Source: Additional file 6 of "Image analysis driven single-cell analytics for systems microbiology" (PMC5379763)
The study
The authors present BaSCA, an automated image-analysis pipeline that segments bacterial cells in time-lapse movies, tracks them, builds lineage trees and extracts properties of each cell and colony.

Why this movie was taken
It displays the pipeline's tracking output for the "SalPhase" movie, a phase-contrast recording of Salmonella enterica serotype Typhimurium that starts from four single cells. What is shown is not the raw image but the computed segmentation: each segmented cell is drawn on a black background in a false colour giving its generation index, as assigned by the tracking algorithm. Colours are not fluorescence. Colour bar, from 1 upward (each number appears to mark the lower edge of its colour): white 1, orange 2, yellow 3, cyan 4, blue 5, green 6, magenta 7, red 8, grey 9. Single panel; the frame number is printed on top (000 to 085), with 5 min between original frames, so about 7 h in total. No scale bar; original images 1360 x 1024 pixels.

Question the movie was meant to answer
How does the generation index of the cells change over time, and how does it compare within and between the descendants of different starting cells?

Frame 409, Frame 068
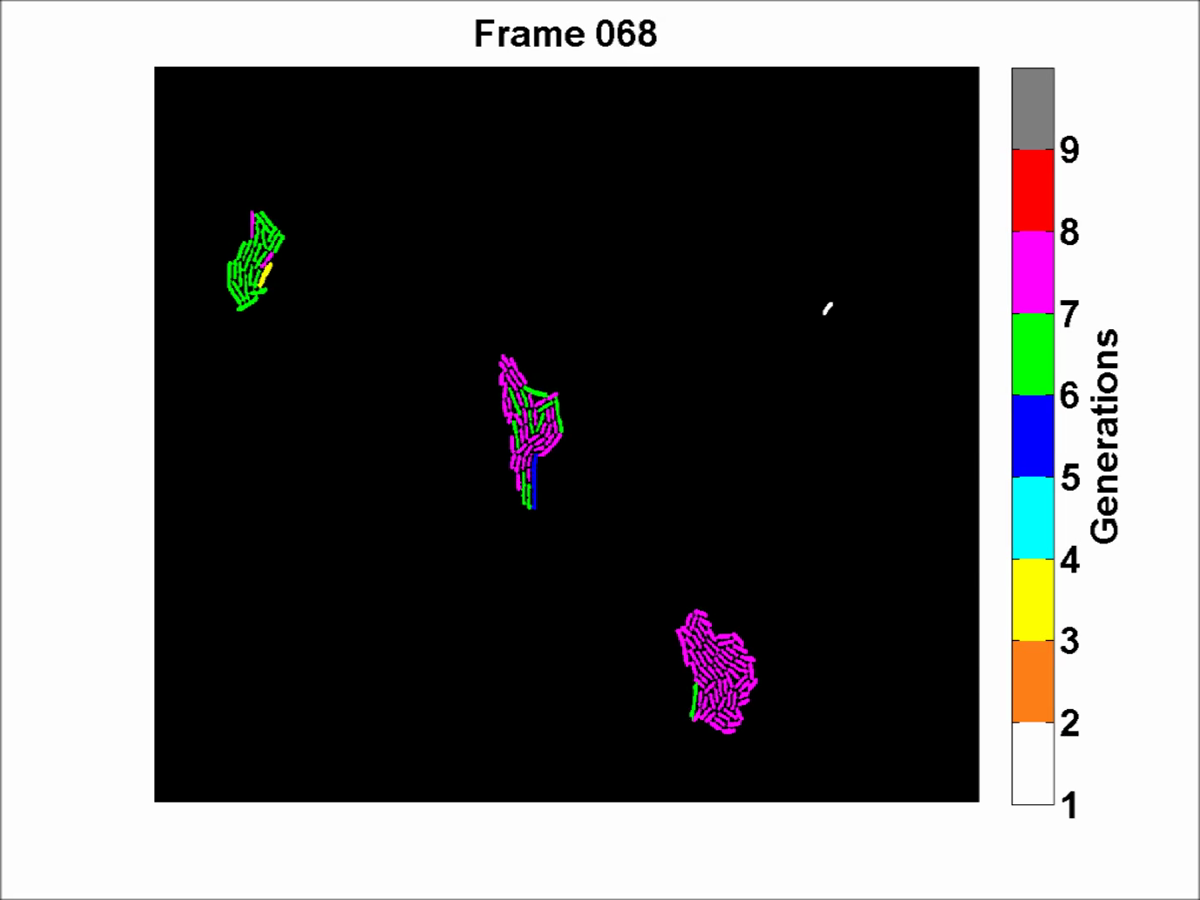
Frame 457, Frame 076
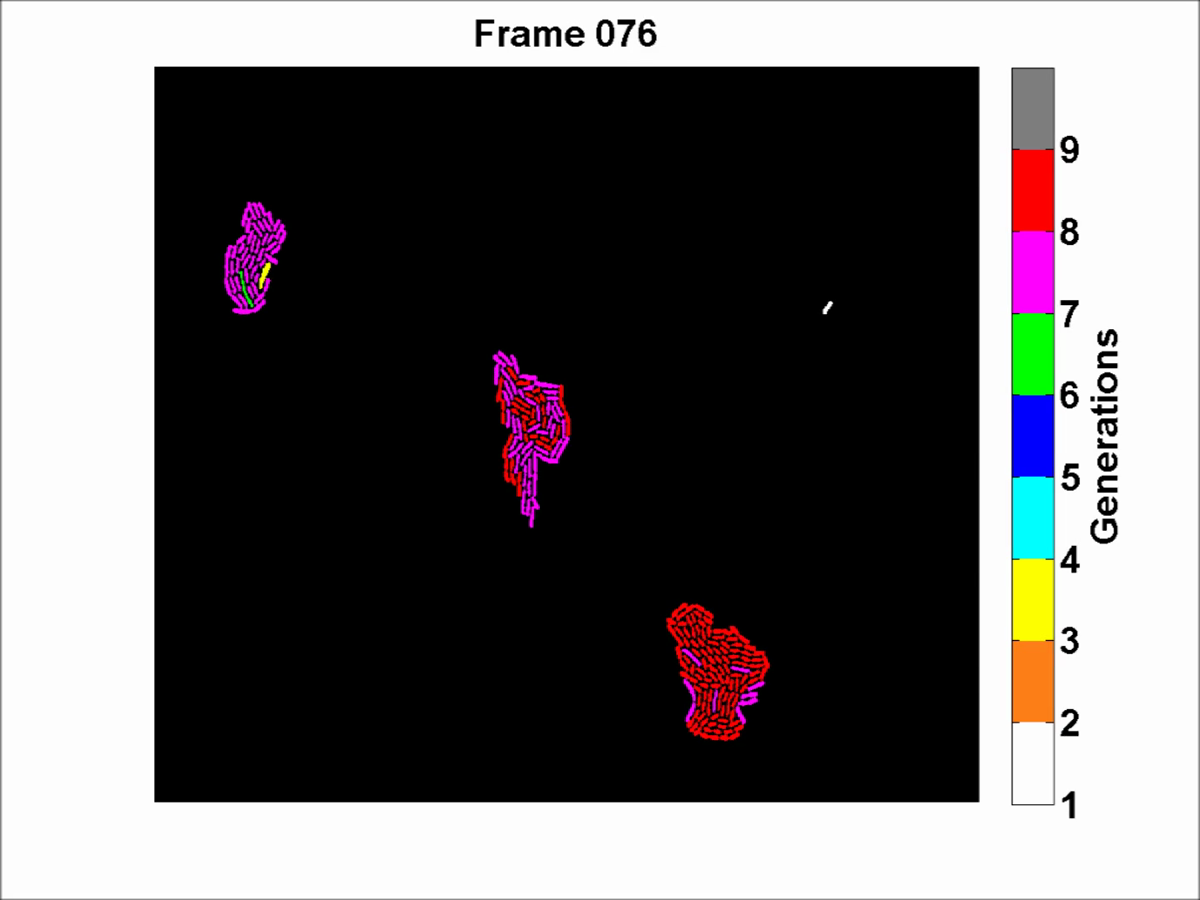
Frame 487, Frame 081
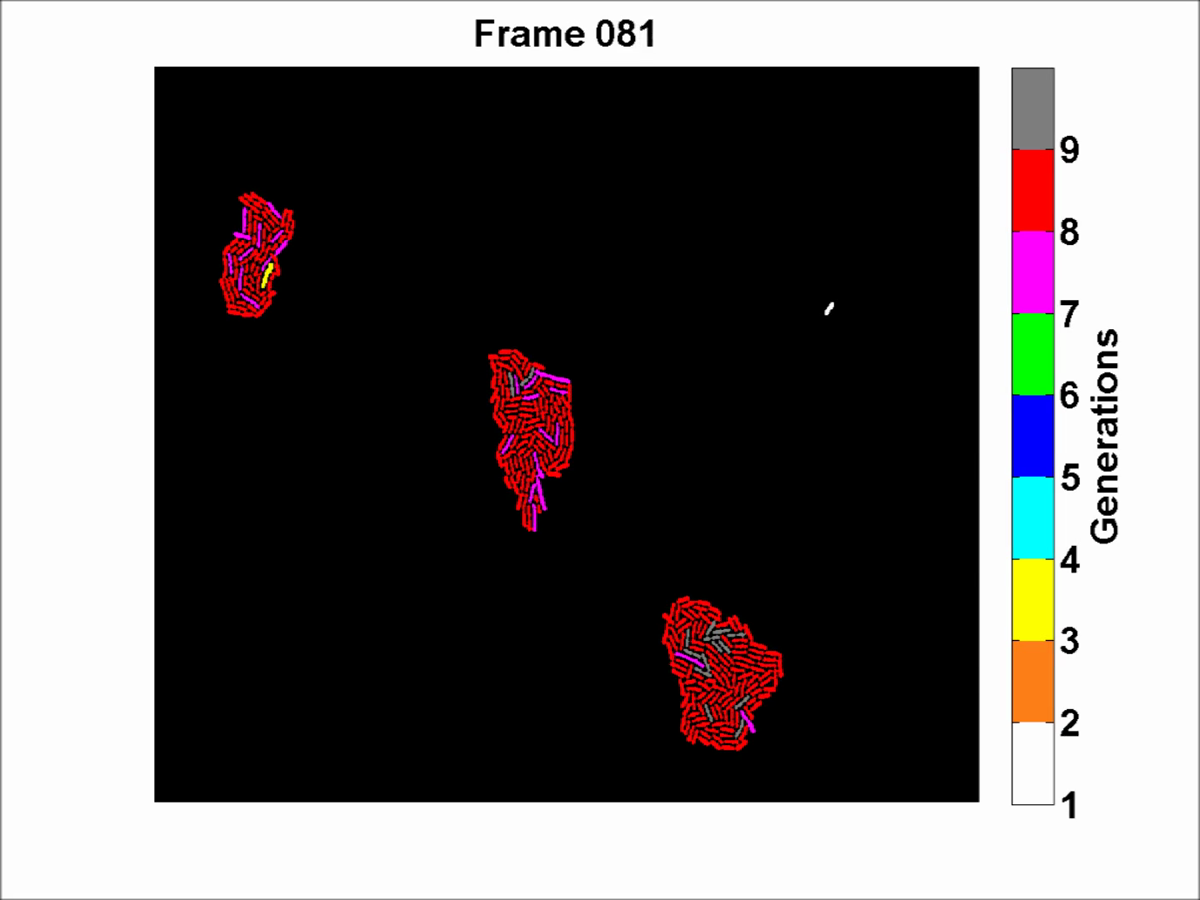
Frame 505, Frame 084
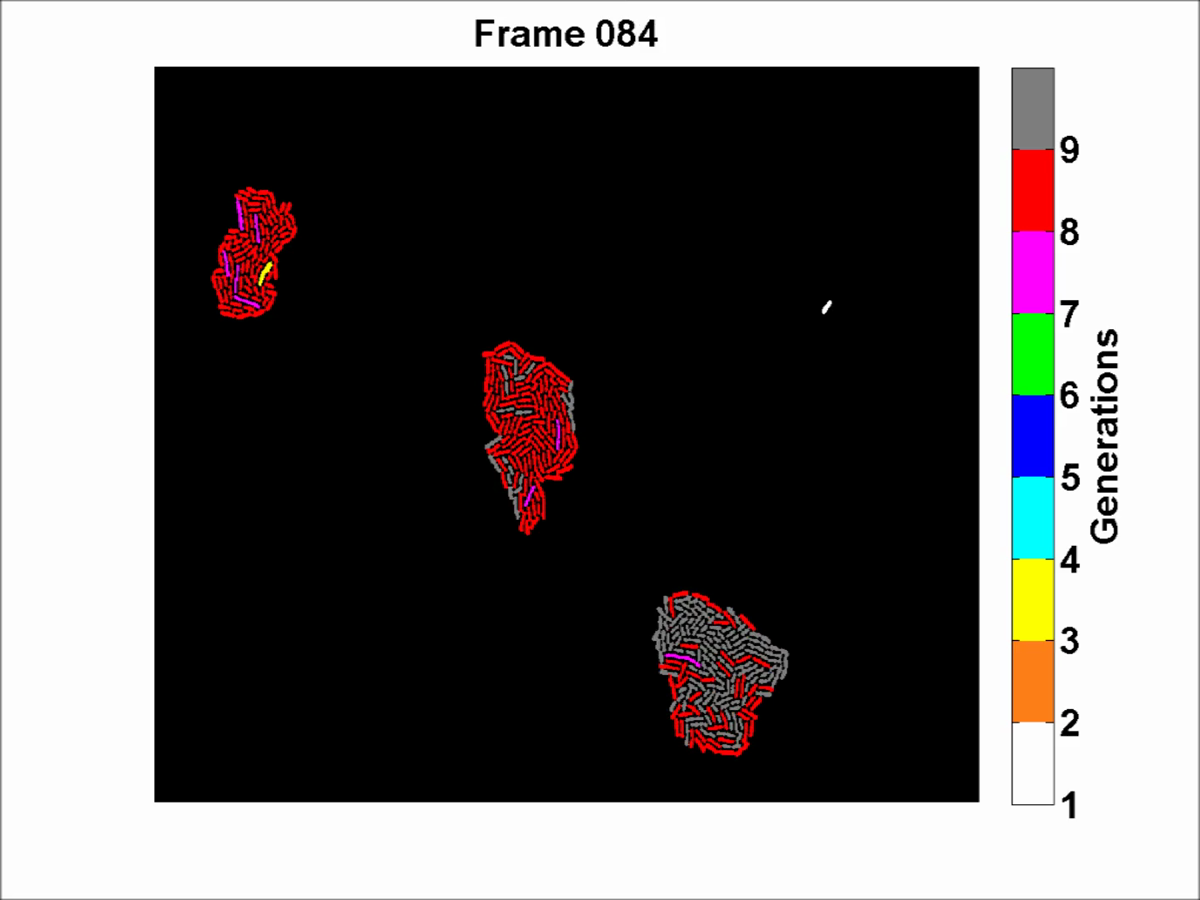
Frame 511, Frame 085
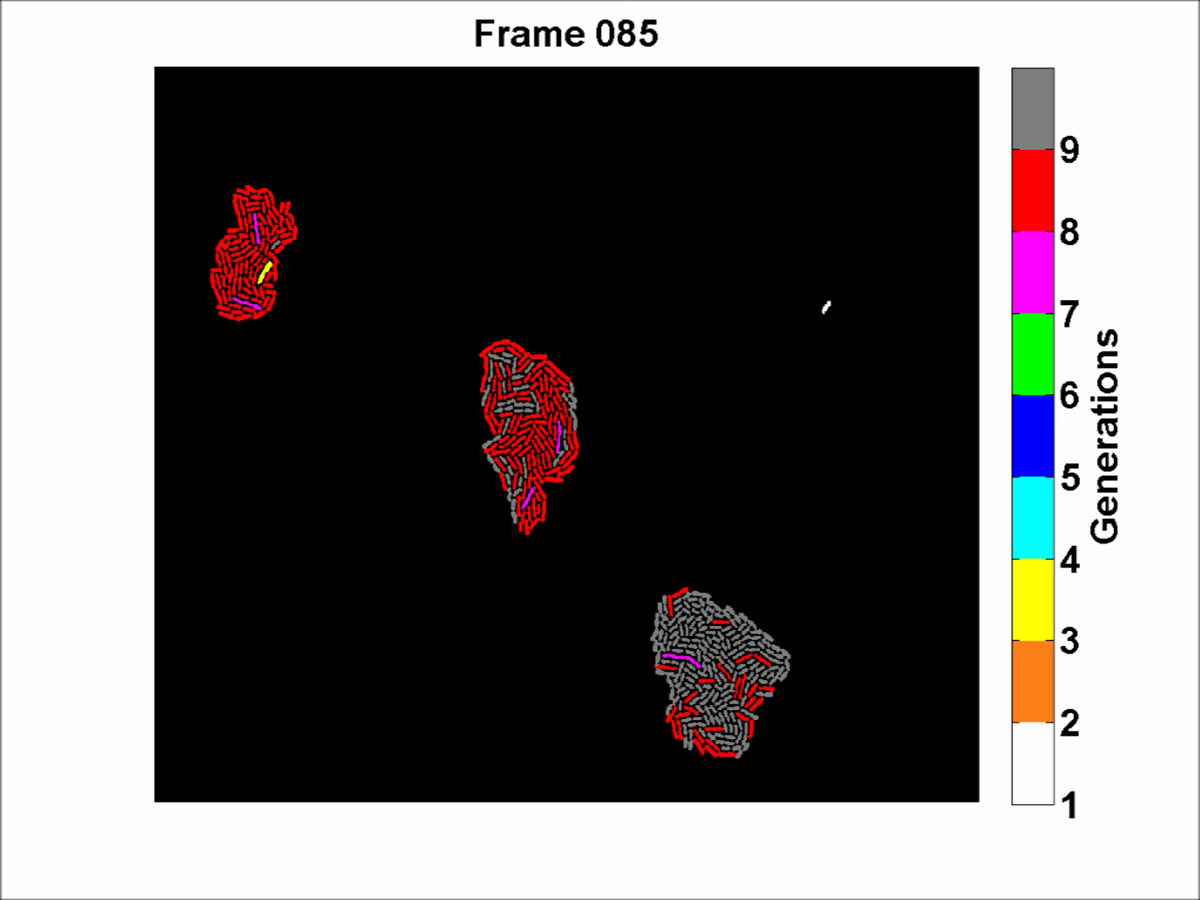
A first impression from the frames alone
Field-wide growth dip while divisions continue, leaving shorter cells. Seen: the three colony outlines barely enlarge around clock Frames 071-077, then visibly enlarge again by 080, while generation 8 spreads through most of the lower-right family. My earlier notes put area gain at 6-9% per 5 min before, 1-2% at 355-365 min and 6-8% from about 390 min. Established: bacteria can complete committed divisions when growth slows. Inference: colonies of very different size and crowding slow together, so the cause is probably shared, such as brief cooling or a medium disturbance, rather than local depletion. Uneven frame intervals alone would slow division and growth equally, which does not fit. The background mentions no perturbation.

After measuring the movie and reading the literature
All measured bacterial colonies briefly slow growth together
In two Salmonella recordings every growing colony measured (3 of 3 and 8 of 8) slowed sharply within the same five minutes, lost about 18-19 minutes of growth and recovered, for an unknown shared reason; where cells were counted, total cell number kept rising.

What could not be tested comes first: the cause. No temperature log, acquisition times, medium or sealing details were available, and the experiment's methods paper could not be opened.

The dip itself is real. In the mask movie 3 of 3 growing colonies fall from about 6% area gain per 5 min to 1-2% in the same interval, frame 71 to 72, and recover by 77-78. Outlines drawn independently on the raw phase film show it too, at three thresholds. The one non-growing founder keeps its size, sharpness and background hold, no frames repeat and the stage moves as usual. One noisy measure, dark-pixel area inside colonies, does not resolve the dip.

Divisions did not pause with growth. Generation colours imply that total cell number rose 6.6% per frame over 71-76, against 7.5% before and 6.3% after, while area rose about 2.5%. This argues strongly against shortened frame intervals. It is clear in 2 of 3 colonies; the third was between division waves. The following waves come later in all three, so some delay is possible. Shorter cells are only partly attributable: colony 3 cells fall below their previous trough, but colony 1 cells are smallest after growth has recovered, in line with a decline over generations.

The dip repeats in the one independent recording. In Multi-SalPhase 8 of 8 sampled colony objects slow at frame 41 to 42, with nearly the same profile and a loss of 19-20 min against 17-18. Divisions were not measured there. Frame number and growth per founder differ between films; biomass per field agrees only within a factor of two.

A shared cause is supported; the reader's preference for cooling over depletion is not. Small molecules diffuse well beyond one field within an hour, so exhaustion of a pad-wide resource would also be synchronous. I rate that about 50%, with a diauxic-like lag as in a published microcolony sugar shift lasting about 20 min. A brief external disturbance is close behind at about 38%: cold shock slows cells in synchrony while divisions are sustained, and one event could explain both films if they ran with staggered starts. Unchanged focus and stage speak against strong cooling.

The source paper does not mention the event in the passages read. Its fits smooth it away, though generation 7 has the lowest mean elongation rate in its table, 0.68 per h against 0.86-0.96, a likely but untested trace. Figs 12, 14 and 16 were not viewed. Growth lags are well known; what is left as new is an unremarked, shared dip in both benchmark films.

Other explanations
1. Brief external disturbance (cooling, heater, handling), about 38%. For: sharp onset, nearly full recovery, one laboratory; an imposed cold shock slows cells in synchrony while divisions are sustained. Against: such a deep fall would need strong cooling, which usually shifts focus and stage, and neither changed; it must occur twice with nearly equal loss. If both films ran concurrently with starts 150 min apart, one event would explain both; recording dates are not given, so this is not excluded.
2. Irregular frame intervals, under 3%: cell number rises 6.6% per frame in the dip, though that number is inferred and was tested only in SalPhase.
3. Focus, threshold or segmentation artefact, about 3%: outlines from two segmentations and three thresholds agree and the control cell is flat; noisy dark-pixel area does not show it.
4. Crowding, layering or depletion local to each colony, about 3%: colonies of different size dip together and recover.
5. Density signalling or another intrinsic programme, about 3%: compatible, untested.

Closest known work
PMC3640066 (passages opened), the nearest: E. coli microcolonies in a glucose-to-lactose shift; summed cell length shows fast growth, a lag of about 20 min, then recovery. Same: duration, shape, microcolony readout. Differs: imposed sugar shift, strongly heterogeneous single cells, other organism. Left as new: an unannounced, field-wide, repeated dip in two published Salmonella benchmark films.
PMC13336770 (passages opened): imposed cold shock, synchronized slowing with sustained divisions; E. coli, lasting cold.
PMC8557071 (passages opened): same group re-analyses the Multi-SalPhase film; birth length and growth rate fall with generation, division times are multimodal; no field-wide dip in the passages read.
PMC10163005 (abstract only): theory of growth and division decoupling in changing nutrients.
PMC3073907 (abstract only): oxygen decline and drying in sealed agar pads.
Reference 13 (the experiment's methods): the id I tried from memory, PMC3623168, was not in the open collection; a title search did not find it.

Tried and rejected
Counting cells by connected components undercounts because neighbours of one colour merge; number was inferred from generation fractions with implausible colours removed, which assumes equal mean area across generations. Dark-pixel area is noisy and does not resolve the dip; kept as a measurement against. Length colours: colony 3 blue (short) 0.08 -> 0.55 over frames 71-75, but 0.57 at frame 85, so shortness is not unique to the dip. Tracking of one arrested Multi cell missed its target; the other is flat at 101-107 px over frames 40-47. In Multi, single-object areas jump at mergers and one drops 12% at 43->44, and I did not check each sampled object by eye; field totals give the same dip. Early frames with few cells are noisy (3-frame mean down to 2.1%), so 'deepest trough' applies to the growth phase.

